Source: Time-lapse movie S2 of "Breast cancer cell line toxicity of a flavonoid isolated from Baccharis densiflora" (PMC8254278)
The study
The authors isolate three methoxyflavones from the Bolivian shrub Baccharis densiflora and test what they do to human breast-derived cell lines, including cell number, cell cycle, movement and signalling. One of them, sideritoflavone, is studied further in the JIMT-1 breast carcinoma line.

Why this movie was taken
It is one of three time-lapse movies (control, 2 µM and 2.5 µM sideritoflavone) used to follow cell movement. From the file order this should be the 2 µM one; the file's own caption does not say. Cells were seeded 24 h before the compound was added and kept in regular serum-containing medium. Imaging is label-free digital holographic microscopy (HoloMonitor M4) in an incubator; there is no fluorescent marker. Colour follows the printed scale, 0 to 16 µm (black, purple, orange, white), probably optical height. Single field; scale bar 200 µm. Images were taken every 5 min for 72 h; the file has 432 frames, so the interval or span shown is unsure. No clock is printed.

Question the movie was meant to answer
How do individual JIMT-1 cells move around over time in the presence of sideritoflavone?

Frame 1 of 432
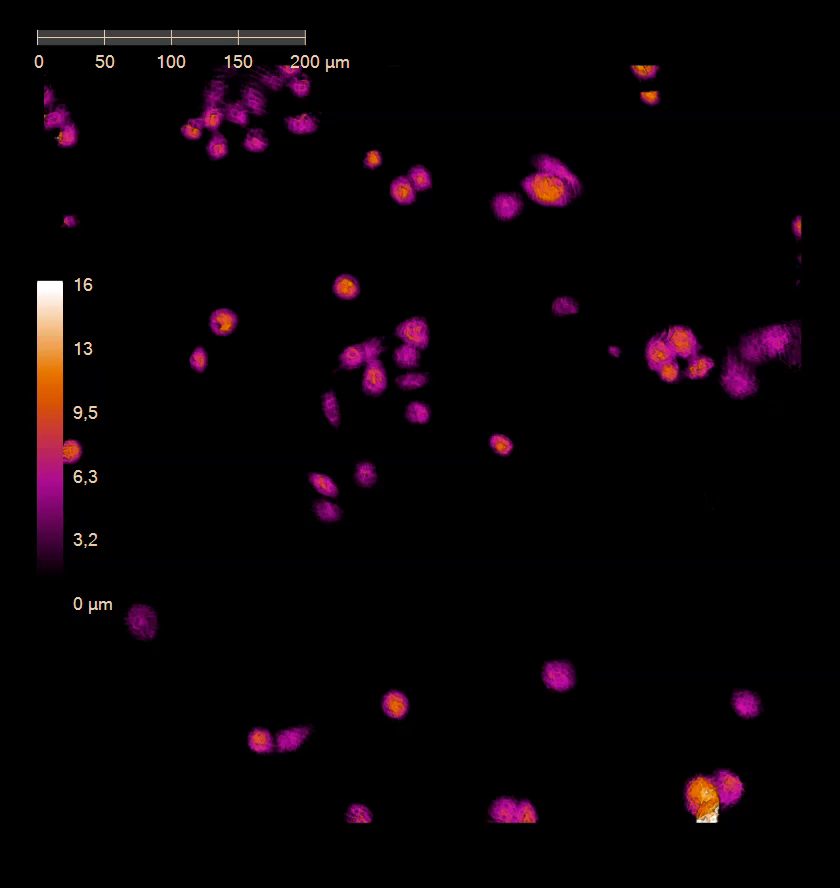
JIMT-1 cells, a HER2-amplified human breast carcinoma line known for resisting trastuzumab, are growing here as a sparse adherent culture. Each cell normally crawls by pushing out an actin-driven lamellipodium, gripping the substrate through integrin adhesions and pulling its rear forward by actomyosin contraction; between moves it can pause, contact neighbours, or round up to divide. The movie asks how far and how persistently individual cells do this in sideritoflavone, a methoxyflavone presumably at 2 µM here. Contrast comes from the phase delay light picks up in each cell, so the height scale reflects thickness together with density, and very thin lamellae may go undetected.

At the start, some fifty cells sit singly, in pairs or in loose clusters, with open substrate around them, so crowding should limit few of them. Most are compact, roughly 20 µm across. Flatter cells reach about 5–6 µm and some are spindle-shaped or drawn out at one end, which suggests spreading and polarity. Others are round and reach 9–12 µm at their centres; these could be weakly spread, preparing to divide, or unhealthy, and one frame cannot separate these. A few cells are much larger than the rest, perhaps polyploid or overlapping. Neither movement nor a drug effect can be judged yet.

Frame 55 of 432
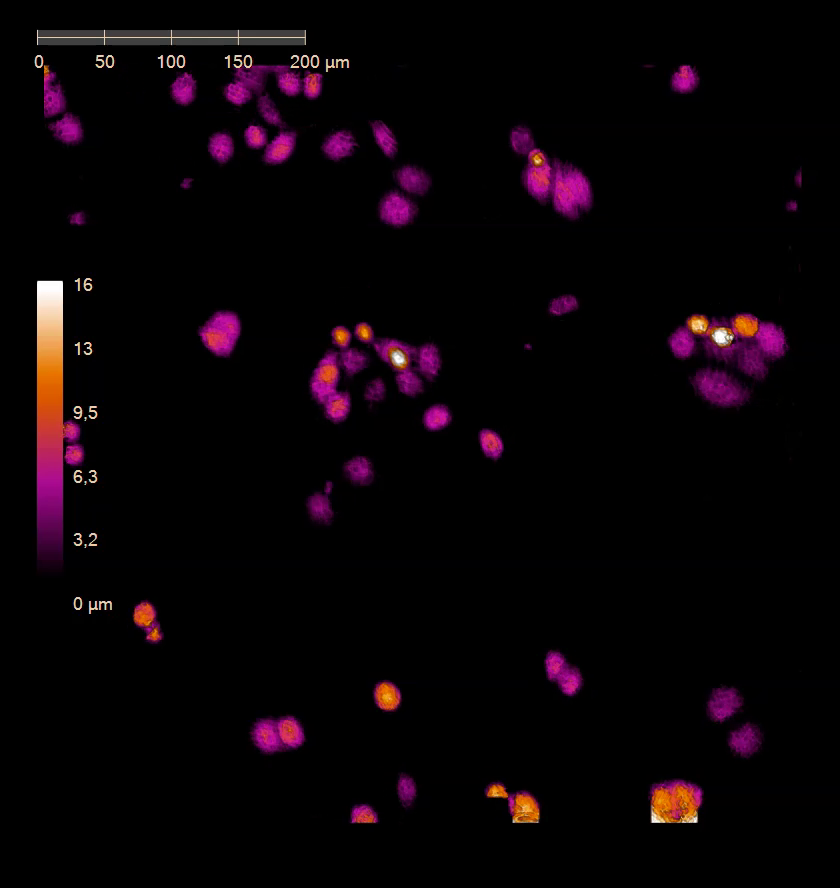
The population is both crawling and dividing. Beneath the central cluster, one isolated cell becomes taller and then gives two compact daughters, which are already flatter but still touching by frame 55. This fits mitotic rounding, cytokinesis and renewed adhesion. The round cell above the cluster also splits after a late rise in height, and its probable daughters then shift some 35 µm toward the cluster. That cell was round from the start, so some early round cells do divide, but long rounding alone could equally mean weak spreading or a slow mitosis.

Movement is uneven. The upper-left group loosens and cells on the far right gather into a tight cluster, while several single cells hardly leave their places, so open space alone does not set speed.

One mitosis goes wrong. The round cell left of the cluster pulls into three similar small bodies at once at frame 25, still linked by thin bridges; they draw back into one broad, flat cell by frames 29–31, which then joins its small neighbour. A tripolar spindle followed by failed cytokinesis fits this best and would leave a polyploid cell. Another tall cell at upper right turns irregular and very dense, suggesting abnormal division or death. One such cell does not implicate sideritoflavone, since cancer lines also divide this way untreated.

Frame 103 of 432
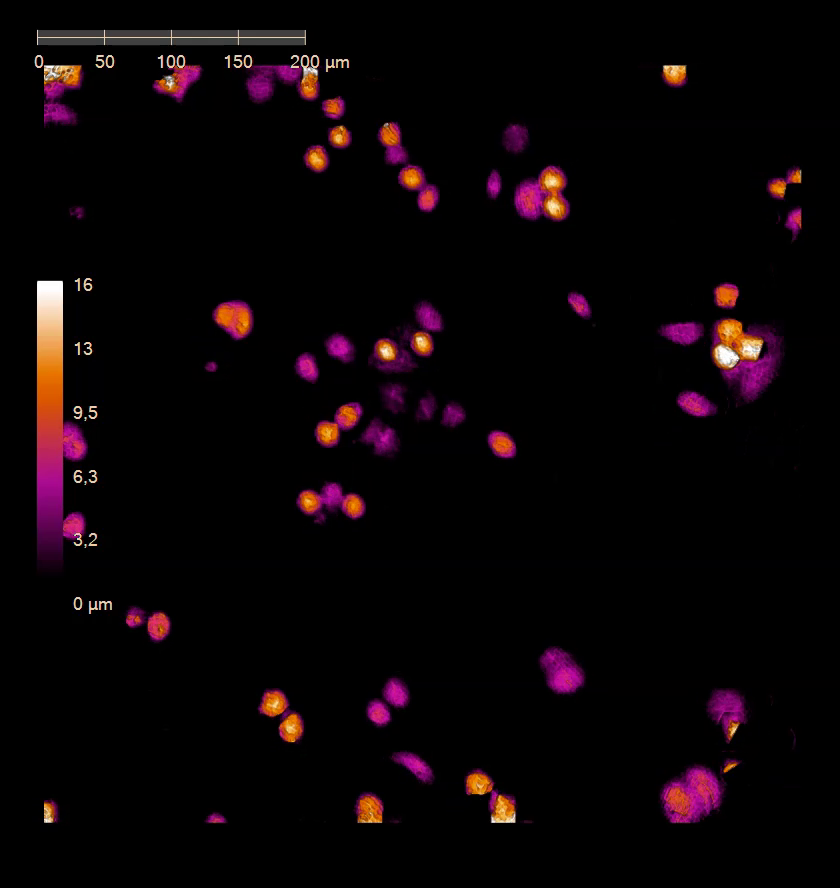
More of the JIMT-1 cells now enter a round, tall state than leave it: tall, compact cells roughly double, to about thirty. Some complete division promptly. A flat cell at the lower right of the central cluster rounds by frame 69, gives two daughters by frame 81, and these soon flatten. The isolated round cell near the bottom also splits, at about frame 71, and its daughters respread; it had been round since the start, 6–12 h, so either its mitosis was slow or it was weakly spread long before dividing.

Others stay round. The two touching flat cells at lower left round within a few frames of each other (71–74), as sister cells entering mitosis together might, and then remain round to frame 103 without separating into daughters. One at the cluster's left edge also stays tall. At 5–10 min per frame this is 2–5 h, long for normal mitosis; in the companion film that appears to be the control, most tall spells last only about 5–8 frames. Delayed spindle-checkpoint release would fit, for example if this methoxyflavone disturbed tubulin, but weakened adhesion also fits.

Flat cells still crawl, loosening the central cluster, while the oval cell to its right barely shifts. Below the upper group, a rounded cell becomes three-lobed by about frame 93–95, perhaps abnormal division or blebbing; its products cannot be traced securely.

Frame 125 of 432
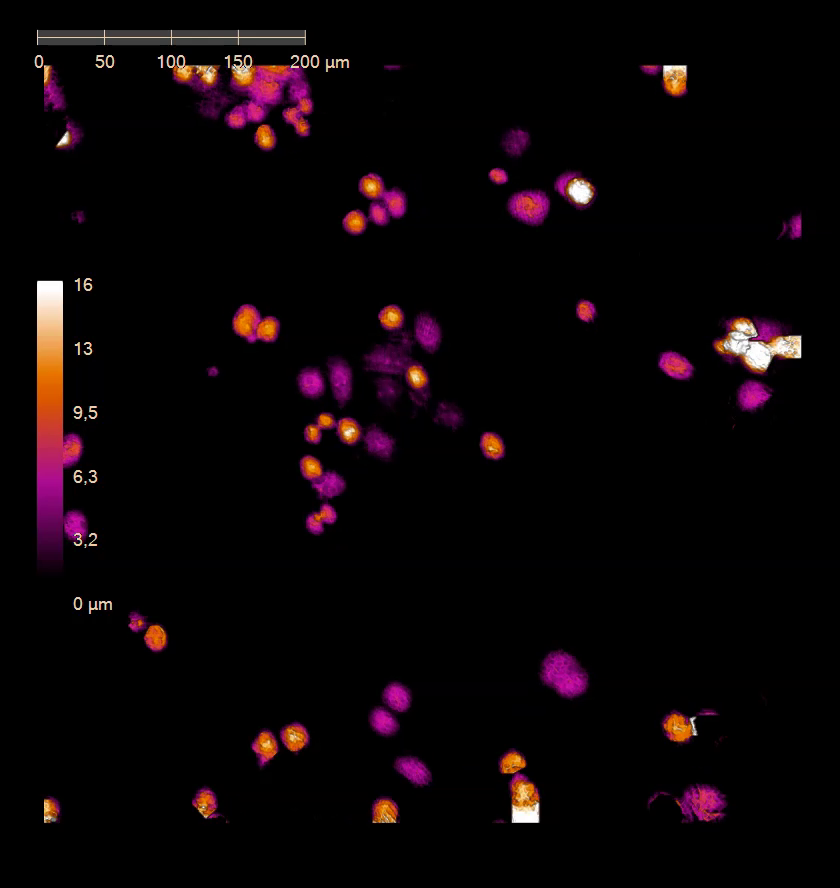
Several of the lingering round cells now prove able to divide, so at least some were delayed in mitosis or rounded well before it, not permanently arrested. At the central cluster's lower-left edge, one of two adjacent round cells, rounded since at least frame 103, splits into two small daughters between frames 121 and 125, while its partner stays tall. In the trio just below, another round cell also yields paired daughters by frame 125. Neither set has had time to respread.

Rounding does not stop movement either. The two tall cells beside the flat central cell move around each other and separate, and the tall cells of the upper chain drift some 40–50 µm downward into a four-cell group with flatter neighbours. Mitotic cells seldom travel that far, so weakly spread crawling, or being carried by neighbours, fits better.

The large lobed cell left of centre resolves into unequal bodies, either an asymmetric division or overlapping cells parting. The far-right cluster saturates the height scale, probably through stacking, although phase errors make its true height uncertain.

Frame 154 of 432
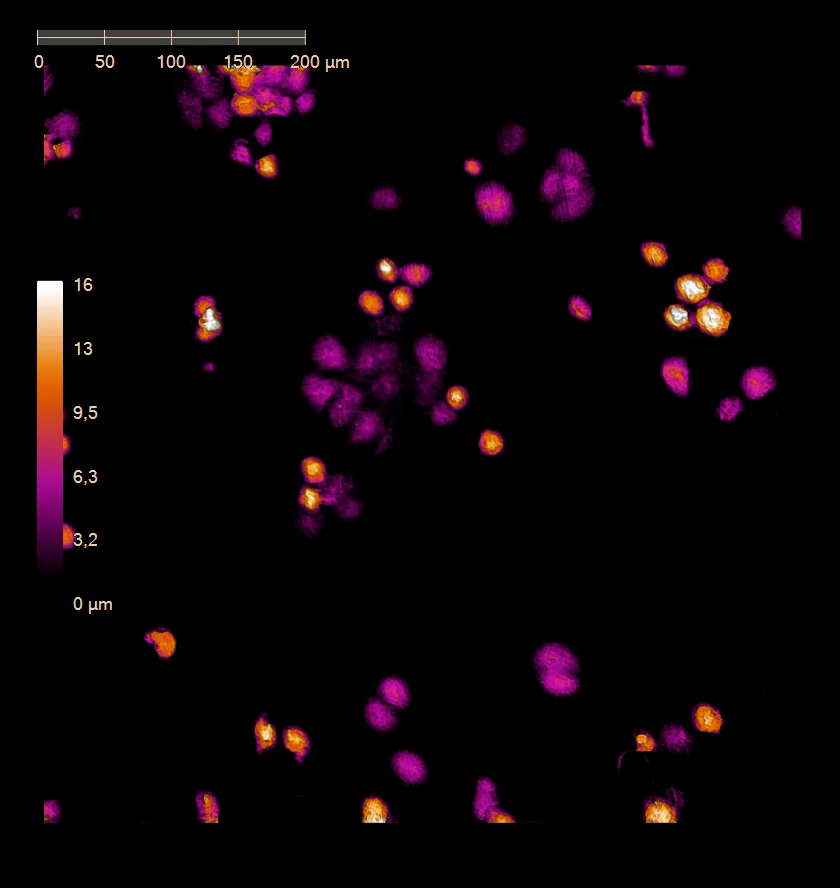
Rounding in these JIMT-1 cells now clearly includes a motile state as well as mitosis. One tall cell from the upper four-cell group stays compact while it travels about 65 µm to the top of the central cluster. Another ends up nearly as far down, leaving a flat neighbour behind. The round partner beside the earlier division also moves about 40 µm away, still undivided. Weakly adherent, contractility-driven crawling would explain this better than mitotic arrest, although the tall oval cell beside the cluster barely moves.

The two daughters at the cluster's lower-left edge respread by frame 135 and join a flat, touching sheet, and the pair below becomes very thin. Their cytokinesis therefore restored adhesion.

At upper right, the very tall cell and its flat neighbour become a three- or four-lobed flat group between frames 139 and 149. This could be an ordinary division plus the neighbour, or a multipolar one. The far-right cluster opens into five distinct tall cells, so its saturated height probably came largely from crowding or phase errors.

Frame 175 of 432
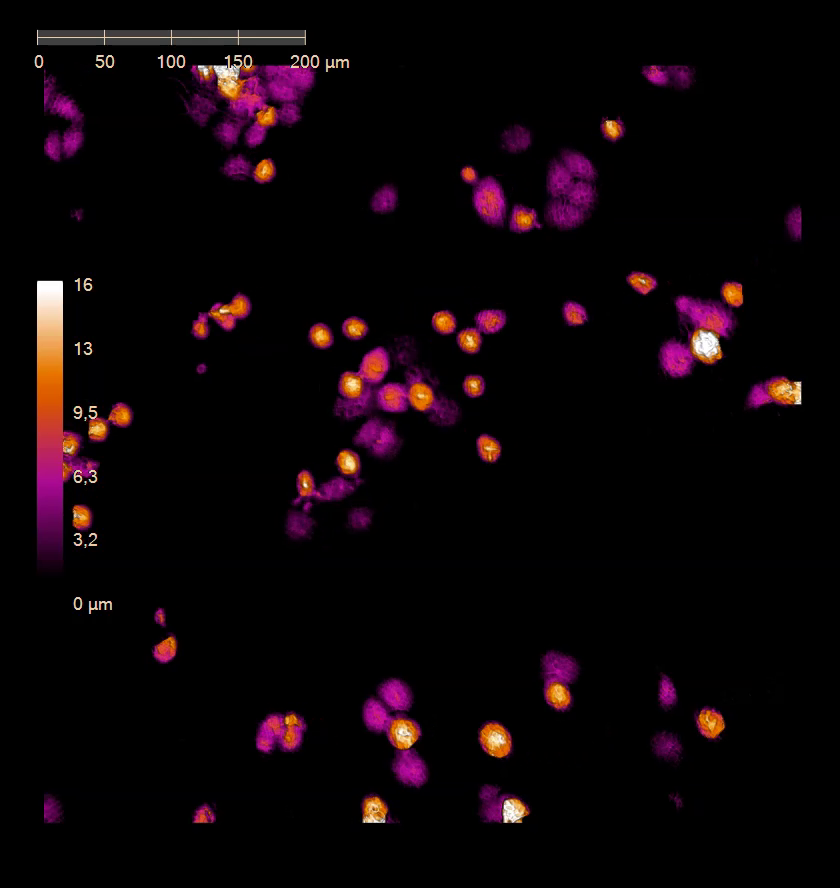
Rounded cells now make the longest moves in this JIMT-1 culture, probably in part by amoeboid-like crawling. The tall cell at the top of the far-right group leaves it and travels about 100 µm to the large flat cell near the four-lobed group, trailing a small rear bleb, drawing out irregularly by frame 171, then compacting again. Such changes suggest cortical contraction with weak, short-lived adhesion. Two tall cells from the lower border also cover 100 µm or more, one ending against the flat trio. Directions differ and the oval cell beside the central cluster still barely moves, so one common flow cannot explain all of it.

A very long rounding ends at lower left. The two cells of the pair that rounded at frames 71–74 draw out long tails, up to about 40 µm, break into several lobes by 169 and from 173 spread as one joined, lobed sheet. After some 95 frames round (8–16 h), mitotic slippage or abnormal division fits; regained adhesion without mitosis is possible.

Elsewhere adhesion is lost. From frame 157 several flat cells in the central sheet thicken or round, and one half of the large lower doublet is tall by frame 161; none clearly divides. At far right a very tall cell apparently spreads flat by frame 175, so rounding is reversible.

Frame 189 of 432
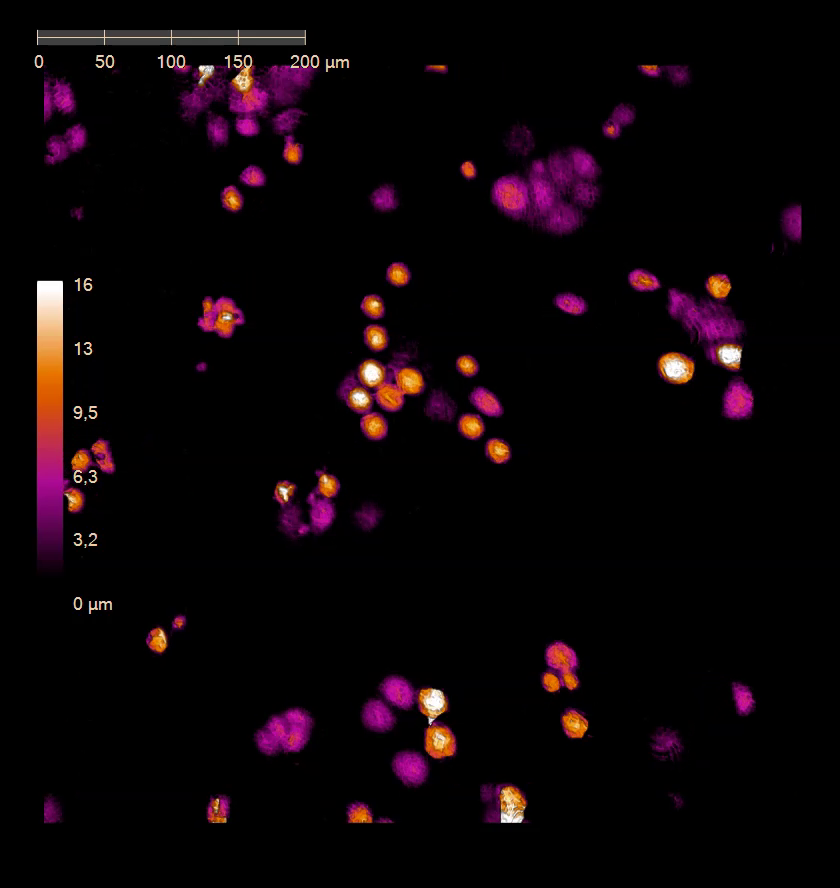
The central JIMT-1 sheet largely completes its retreat from the substrate. The flat cell at its lower edge turns compact by frame 177 and tall by 180, and its neighbours follow; two are at or near the top of the scale by 189, and none has divided. Near-synchronous mitotic arrest is possible. However, the daughters born around frame 125 joined this sheet, and if they are among these cells, a second mitosis is improbably early, so lost adhesion or raised cortical contractility fits better.

Elsewhere adhesion returns. The rounded traveller between the large cell and the four-lobed group flattens by frame 177 and joins them, perhaps helped by contact. The lobed group at lower left also flattens.

True division continues: near the lower right, a tall cell beneath a flat neighbour probably splits into two small bodies by 187–189. Another tall cell crosses about 100 µm between frames 184 and 189, so fast that loose attachment or drift may contribute, though nearby cells do not follow it.

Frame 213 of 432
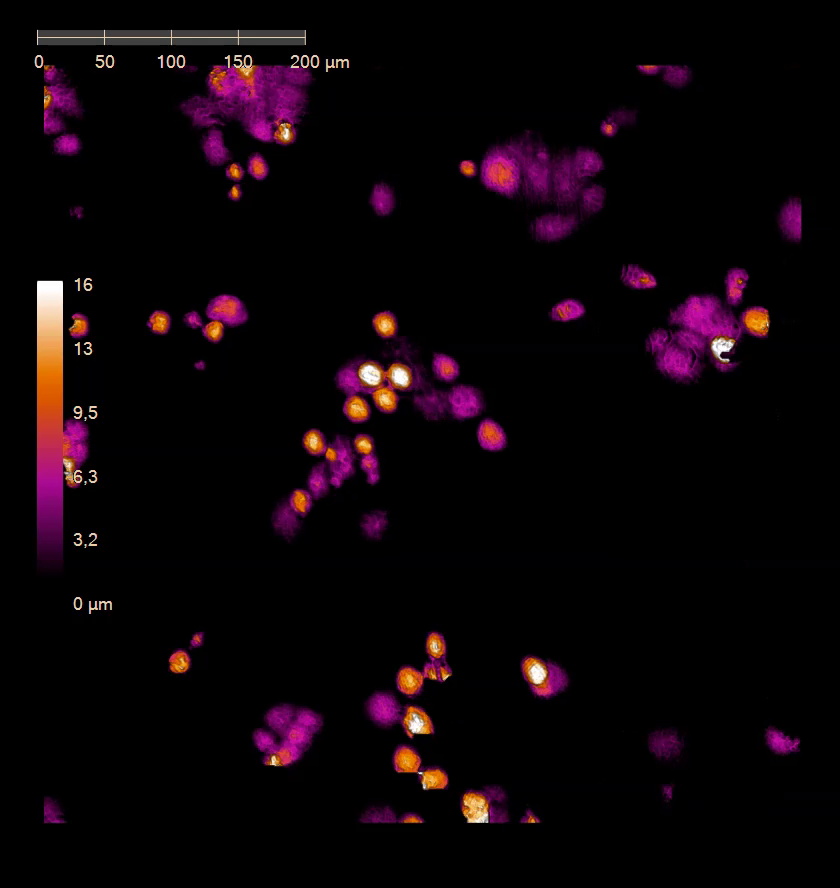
Most of the central JIMT-1 cells stay rounded instead of respreading. Two remain very tall through all 24 frames (2–4 h) without dividing, and a neighbour leaves still round, so prolonged mitosis and lost adhesion may coexist. Weak attachment still permits travel: the two upper cells of the central chain leave in turn, about 195 and 140 µm, along nearly the same arc past the lobed group at left. A shared course a few frames apart suggests drift of loosely held cells as much as independent crawling.

Other cells regain adhesion, often after irregular shape changes. At far right, a very tall cell breaks into lobes by frame 201 and contributes to a flat, many-lobed group by 209. Below the central cluster, two dense cells become lobed and then several unequal, low bodies. Multipolar division or mitotic slippage could produce this; blebbing or fragmentation is also possible, especially for the smaller bodies.

At upper left, a tall cell yields two compact bodies by frame 213, possibly daughters. At lower right the flat neighbour of the two new bodies rounds by frame 191–193 and stays very tall above them; one body flattens at once and the other, dense until about 209, is low by 213, as daughters regaining adhesion would be. Two flat cells in the lower group also round up.

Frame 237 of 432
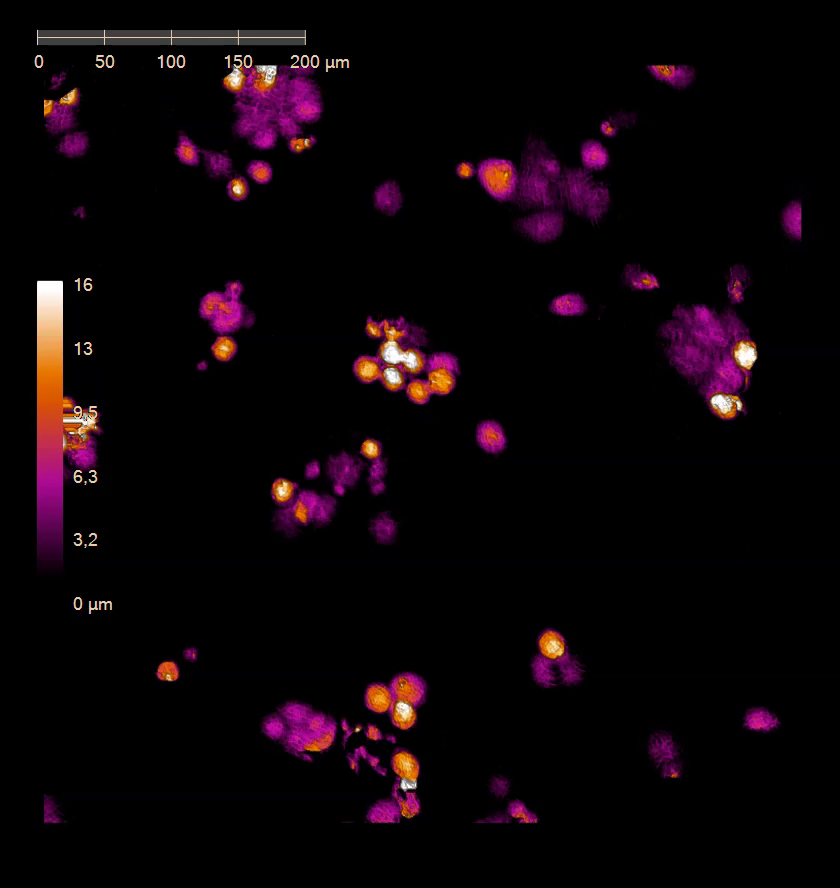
Rounding now spreads through the central JIMT-1 cluster as its last flat members lose their spread shape. The right-hand flat cells contract, one already tall by frame 225, while the flat cell beneath the tall ones is no longer visible by 237. About six tall cells now huddle closely, implying that cell–cell contacts outlast substrate adhesion. The original very tall pair shift around each other without a clear division, so delayed mitosis remains possible. Broken bodies appear abruptly above them and in the lower group; blebbing or death is possible, but phase errors could mimic both.

Rounded cells still migrate: the one above the cluster leaves after frame 221 and covers about 110 µm to the lobed group at left, whose own tall neighbour merges into its outline by 229, perhaps spreading or overlapping.

The paired bodies at upper left become one by 217, so my division call was premature; failed cytokinesis or transient lobing fits better. At lower right, two flat bodies lie side by side from frame 215, as expected of the daughters born around frame 187, while the tall cell above them, round since about 191, still does not divide.

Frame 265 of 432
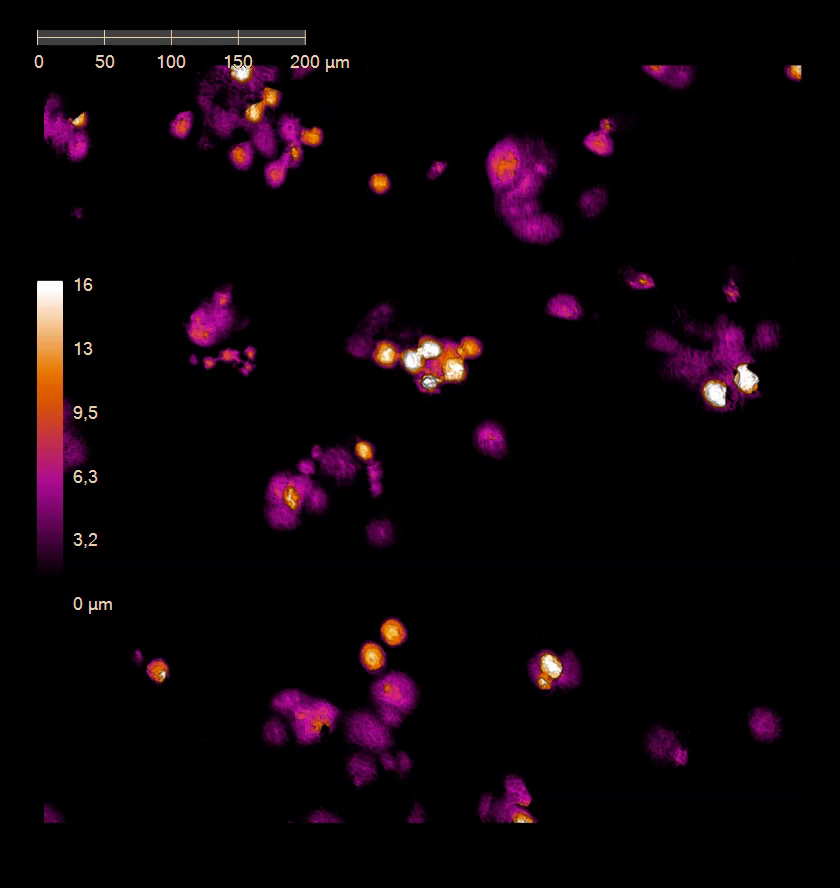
Broken outlines now lead to different fates in these JIMT-1 cells. The bodies above the central cluster resolve into two similar, compact cells by frame 242 and flatten against their thin neighbour by 251, so the death I considered there is unlikely; a strongly blebbing division fits better. In contrast, the tall cell beneath the lobed group at left turns irregular at frame 260 and is a string of small bodies by 265. Apoptotic fragmentation is plausible, but respreading could still follow. The lower group's fragments are replaced by several unequal flat bodies, consistent with abnormal division or blebbing.

The isolated flat cell at top centre becomes tall between frames 256 and 260, still undivided at 265. Such quick retraction without neighbours suits mitotic entry, though detachment remains possible.

About six central cells stay tall and clustered, prolonging their arrest or weak adhesion. The upper-left lobed sheet loosens into separate compact bodies, whereas the upper-right large cell and its flat neighbours draw into a continuous arc.

